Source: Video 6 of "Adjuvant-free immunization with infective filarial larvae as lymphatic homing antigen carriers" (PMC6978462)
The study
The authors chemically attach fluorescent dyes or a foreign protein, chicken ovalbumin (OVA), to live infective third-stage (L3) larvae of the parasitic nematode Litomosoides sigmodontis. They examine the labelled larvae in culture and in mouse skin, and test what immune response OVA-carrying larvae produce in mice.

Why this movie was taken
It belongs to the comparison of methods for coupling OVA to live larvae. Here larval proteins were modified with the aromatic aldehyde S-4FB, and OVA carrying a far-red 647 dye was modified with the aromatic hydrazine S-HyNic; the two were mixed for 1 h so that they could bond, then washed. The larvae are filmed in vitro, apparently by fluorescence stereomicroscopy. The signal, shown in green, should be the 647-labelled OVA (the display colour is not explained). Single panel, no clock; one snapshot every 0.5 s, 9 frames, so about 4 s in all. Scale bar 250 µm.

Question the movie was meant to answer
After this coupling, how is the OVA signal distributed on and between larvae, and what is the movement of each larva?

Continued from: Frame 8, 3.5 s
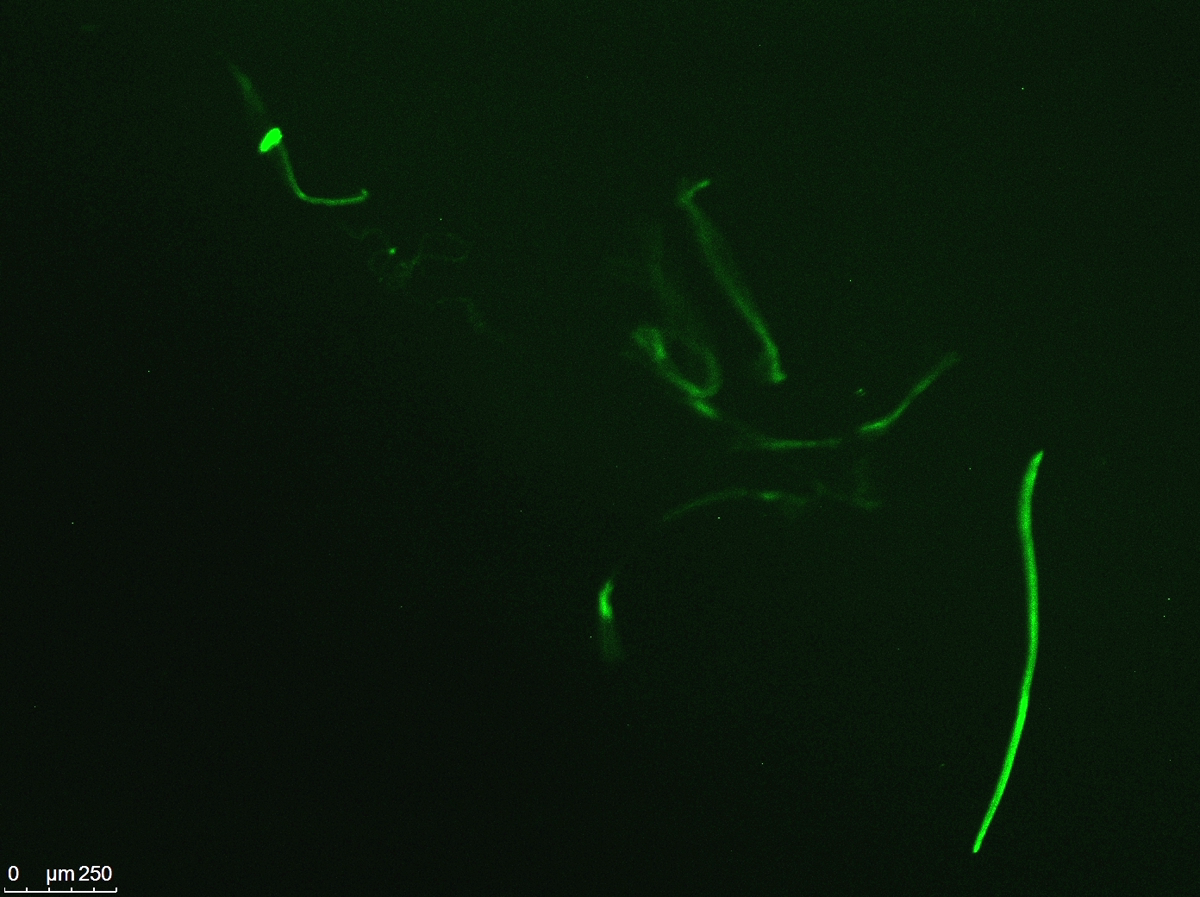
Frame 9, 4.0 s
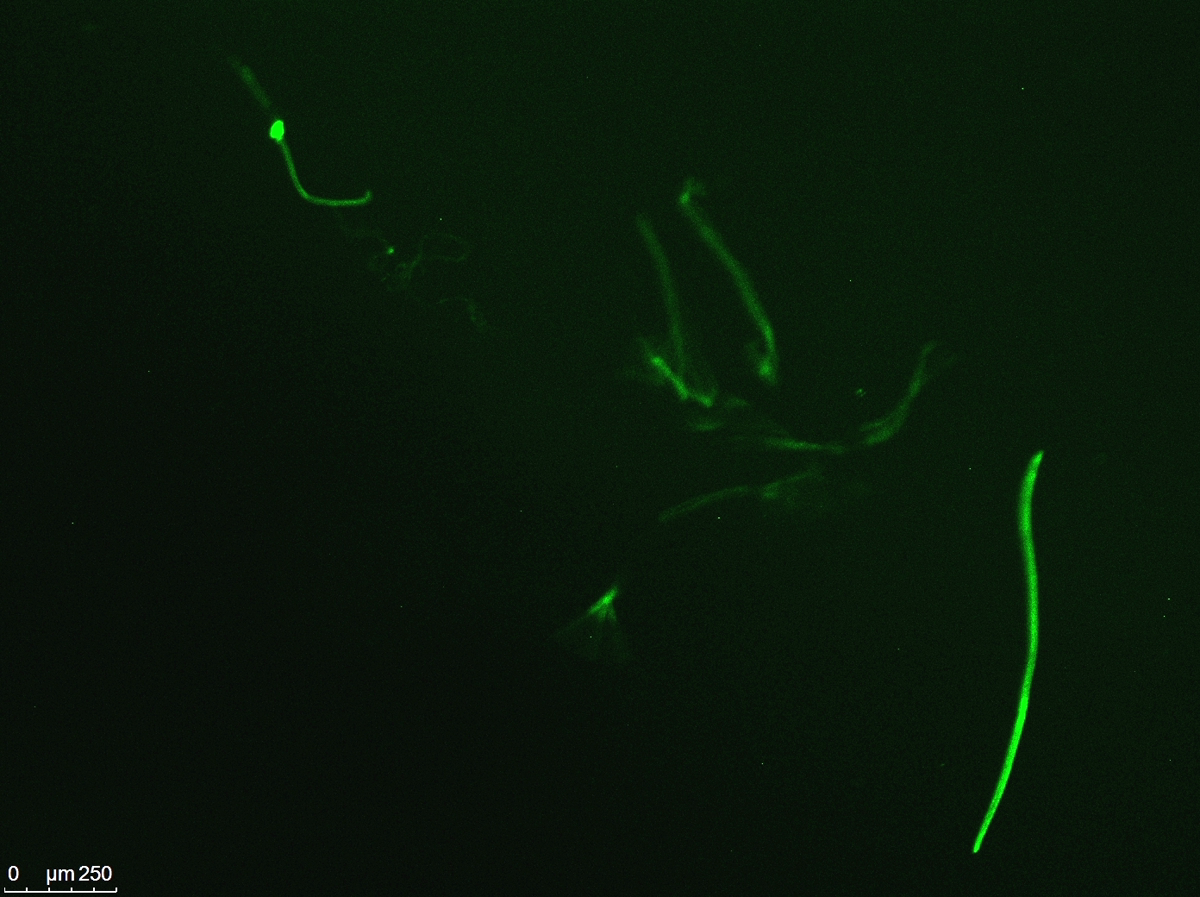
The mobile larvae are still thrashing at 4 s, so their neuromuscular system keeps working after coupling for as long as we can watch. The curled larva's end now bends to the opposite side of its body: all earlier loops and hooks lay on one side, and the faint ring now lies on the other. The bend has reversed, which fits contraction of the opposing longitudinal muscle, although a roll of the body could look the same. The neighbour's open hairpin tightens into an acute fold, while its smeared upper stretch settles into a clean, labelled body. The bent larva flexes again and its outline doubles, with the dark gap still present. The short segment fans out at one end. The deposit moves about 25 µm with its larva and looks compact again, so it stays attached.

The most heavily labelled larva has not moved by even 1 µm throughout. Blur cannot explain the whole difference in OVA: the deposit-bearing larva has sharp, nearly still stretches that remain dimmer. Heavy coupling may have impaired the bright larva, but the reverse is possible: an already dead or damaged larva might expose more protein to the reagents. One animal over 4 s cannot separate these.

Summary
Each L3 larva is a pressurised tube: longitudinal muscle bends it against body pressure and an elastic cuticle. S-4FB should place aldehydes on exposed cuticle amines, which bond to HyNic-OVA, so the label rides on a surface that must keep flexing. From 0.5 s the dim central larvae bend hard. One shows a nearly closed loop at one end (0.5–1.0 s), an open hook on the same side (1.5–2.5 s), a loop again (3.0 s), then a bend to the opposite side (4.0 s); sampling is too coarse for a beat rate. Its neighbour passes through an S-shape (1.0 s) and smeared folds, swings its upper end clear (3.0 s), then forms a hairpin (3.5–4.0 s), so different body regions probably contract at different times. Another larva flexes steeply at 1.0 s, to nearly a right angle at 3.0 s, and again at 4.0 s. The larva with the compact deposit swings more gently about a stable bend, leaving the deposit about 70 µm from its start. The most heavily labelled larva never moves.

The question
OVA signal is uneven between larvae: one is bright along its whole 0.9 mm, while several are dim. It is also uneven along single larvae. The compact deposit moves with its host (1.0, 2.0, 4.0 s), and the short bright segment is probably the intensely labelled end of a dim larva, joined to it by a faint strip (clearest at 1.0 s). The central larvae and that segment thrash, the deposit-bearing larva bends modestly, and the brightest shifts less than 1 µm in 4 s. The authors' caption reads the movie as non-uniform labelling in bright patches, with weakly or non-motile larvae dying or dead; the movie itself shows only stillness. Blur and focus distort loading on moving worms. There is no uncoupled control or viability stain, so covalent attachment and the cause of immobility remain unresolved.

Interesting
The brightest larva is the only motionless one, yet the short bright segment belongs to something that moves. Heavy loading may impair larvae, or dead larvae may bind more OVA; a bright patch need not abolish movement. I am unsure of the cause. Score motility before coupling, vary the S-4FB dose, and add a viability dye.

The deposit, about 40 µm across, stays with its larva through repeated swings. It could be aggregated OVA, or a tight coil of body: coiled larvae in the authors' Video 7 make similar bright clumps, and only about 480 µm of this larva is visible, although an end out of focus would also shorten it. Confocal imaging and HyNic-OVA cleared of aggregates would distinguish these.

Thin labelled threads lie beside that larva. Their tangle stays put, but a free strand swings by about 75 µm (0–2.0 s), probably in fluid the larva stirs, though active movement is not excluded. They may be shed surface coat, which would mean antigen can leave the worm, or simply fibres; confidence is low. Filming longer, staining for larval surface proteins and running a worm-free control would test this.

